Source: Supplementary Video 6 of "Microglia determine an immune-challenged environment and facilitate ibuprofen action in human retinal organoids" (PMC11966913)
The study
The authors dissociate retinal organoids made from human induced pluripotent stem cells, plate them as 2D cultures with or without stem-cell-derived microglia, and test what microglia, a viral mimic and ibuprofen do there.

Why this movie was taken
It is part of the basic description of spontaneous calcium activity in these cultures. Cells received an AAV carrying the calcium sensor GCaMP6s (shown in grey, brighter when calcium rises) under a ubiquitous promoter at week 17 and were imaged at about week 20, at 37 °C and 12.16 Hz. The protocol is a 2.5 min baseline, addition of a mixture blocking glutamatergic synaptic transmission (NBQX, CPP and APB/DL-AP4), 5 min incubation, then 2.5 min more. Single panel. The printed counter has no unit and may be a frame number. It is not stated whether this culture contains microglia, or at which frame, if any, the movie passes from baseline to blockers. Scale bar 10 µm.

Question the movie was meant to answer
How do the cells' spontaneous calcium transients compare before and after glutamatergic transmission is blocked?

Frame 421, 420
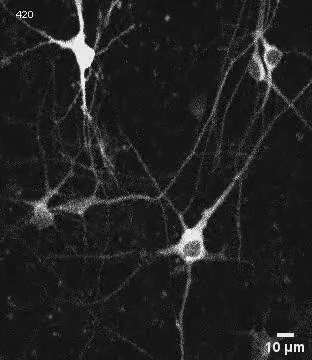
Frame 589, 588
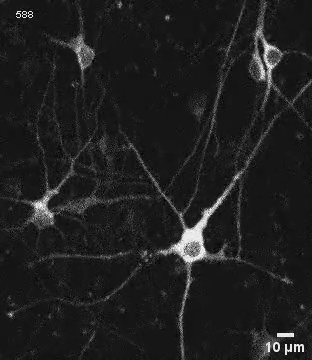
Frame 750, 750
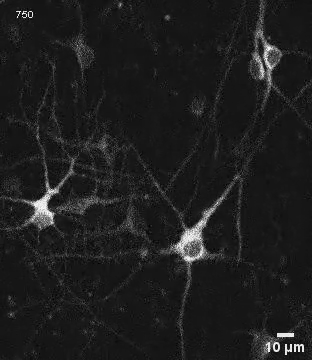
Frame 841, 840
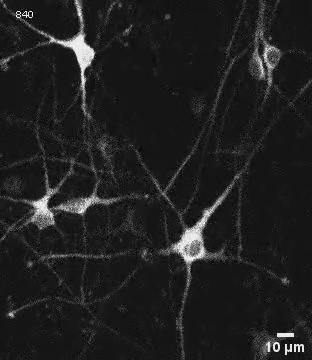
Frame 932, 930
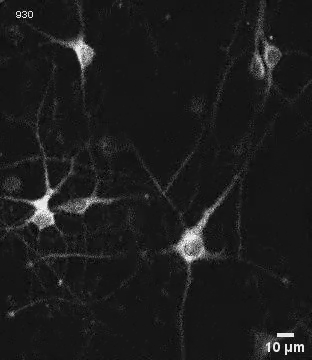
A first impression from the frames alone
Two separate neurons fire together three times, including once under presumed blockade, with the upper-left cell apparently leading. Seen: joint rises occur near 420, 840 and 3288, and no large transient of the pair was noted at other times. At 3288 the upper-left soma and main branches are already lit while the spindle soma is only starting, and at 840 the spindle soma is dimmer than at 852. In the third event the spindle soma begins to fall by the last frames while the upper-left cell stays saturated. The left neuron touching the spindle cell does not join. Inference: a one-way or asymmetric coupling by gap junctions, a non-glutamatergic synapse (acetylcholine, GABA while depolarising) or a shared driver. A consistent order would favour transmission from the upper-left cell over a common input.

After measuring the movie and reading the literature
Two distant retinal neurons flare together three times
In one film of human stem-cell-derived retinal neurons, two cells about 90 µm apart flared within half a second of each other in all three of their large events, one of them in the half presumed to be under glutamate blockers, but what links them is untested and the film cannot show which goes first.

What cannot be settled comes first. Only every sixth frame was available, the blockers have no efficacy check in this field, and no coupling or receptor drug was tested. Order and mechanism are therefore open.

What is seen is clear. Most neurons here keep their own calendars: the large central cell ticks in small steps, the left neuron moves from small steps to large slow transients. The upper-left neuron and the spindle-shaped neuron are quiet for most of the movie and flare strongly three times, together in 3 of 3. Weak unshared steps exist, one of them unexplained (spindle, frame 1219). Simulated coincidence is a few in a million before allowing for choosing the pair afterwards.

They are two cells, about 90 µm apart, whose events scale and decay differently. Their arbors meet or cross between them, and the long process toward the paired cells behaves like a spindle neurite. No other visible cell joins all three events. A correlation between the spindle and the left neuron touching it is mostly image overlap. Between flares the pair hardly correlates (0.12).

The third event lies after a splice at frames 1687–1693, presumed to be the drug boundary because the matching TTX movie goes silent at its midpoint. So 1 of 3 events is under presumed blockade. Yet activity here does not visibly drop after the splice; the left neuron has 6 onsets before and 8 after. Either much of this activity is glutamate-independent or the block failed.

The upper-left cell looks first, but its soma is clipped. Unsaturated thin processes still give 0.09–0.31 s, less than one sample. Patches within one cell differ as much, the ranges overlap in event 3, and a single cell in the TTX movie varies by 0.2–0.4 s along its own length. The proposed one-way order is not supported.

A small functional unit is the best reading, with a hidden common driver close behind. No confirmed second pair appeared in 0 of 4 other calcium movies; mapped hits were single cells or touching bodies, though not all loose-threshold hits were mapped.

The paper gives only per-cell frequency and amplitude in what was examined. Glutamate-independent correlated activity is known in developing retina, as is amacrine–ganglion coupling; brain-organoid neurons synchronise through glutamate. This is one small new case of a known kind. Full-rate data, then gap-junction, nicotinic and GABA-A blockers, would decide it.

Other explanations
1. Common driver outside the field or unlabelled (about 30%). For: many neurites enter from outside the cropped field; the two responses scale independently. Against: none of the other visible cells joins all three events.
2. Residual glutamate transmission through incomplete block or metabotropic receptors, as the nature of the link in event 3 (overlaps with the main reading; about 20%). For: no positive control; activity in this field does not drop after the splice. Against: nothing in this movie.
3. Chance (about 1% after allowing for post-hoc choice).
4. One unit, overlap or bleed-through (about 3%). Against: separate bodies, different scaling and decay. For: a cytoplasmic bridge cannot be ruled out at this resolution.
5. Focus change or rescaling (<1%). Against: changes are confined to the two arbors, whereas focus-like changes affect the whole field.
6. UL-first order as clipping and kinetics artefact: about 65%. The residual delay is within same-cell scatter.

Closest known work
NEAREST: PMC9988258 (passages opened). Embryonic mouse retinal waves are nearly abolished by gap-junction or nicotinic blockers; it cites rabbit stage 1 waves that survive antagonists of fast transmitters. Same: correlated spontaneous retinal calcium events not needing glutamate. Differs: intact animal retina, many cells, propagating waves. Left as new: one distant pair in dissociated human retinal-organoid culture, 3 events.
PMC10244514 (passages opened): mouse starburst amacrine cells are tracer-coupled mainly to ganglion cells before eye opening. Same: a possible electrical route. Differs: no co-firing in human culture.
PMC6739638 (passages opened): dissociated human cerebral-organoid neurons show synchronised calcium bursts blocked by CNQX. Same: synchrony in dissociated human organoid neurons. Differs: brain, network-wide, glutamate-dependent.
PMC6508742 (abstract snippet only): model of gap-junction-driven stage I waves.
PMC6247779 (abstract snippet only): amacrine–ganglion coupling.
Nine title/abstract searches returned no paper on pairwise co-firing in human retinal-organoid neurons; that is a limited search.

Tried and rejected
Soma-versus-soma order: rejected, UL clips. Per-event pixel choice: noisy, replaced. UL lead from thin processes: no longer accepted, since same-cell scatter is as large. Full-rate ordering: not possible. Left–spindle coupling from a 0.45 correlation: rejected as local overlap. Co-firing hits in the TTX movie and 4b: mapped ones are single cells with neurites or touching bodies. Spindle rise at 1110–1140: field-wide change. Big-neuron participation: only event 2. A visible blocker effect in this field: not found.

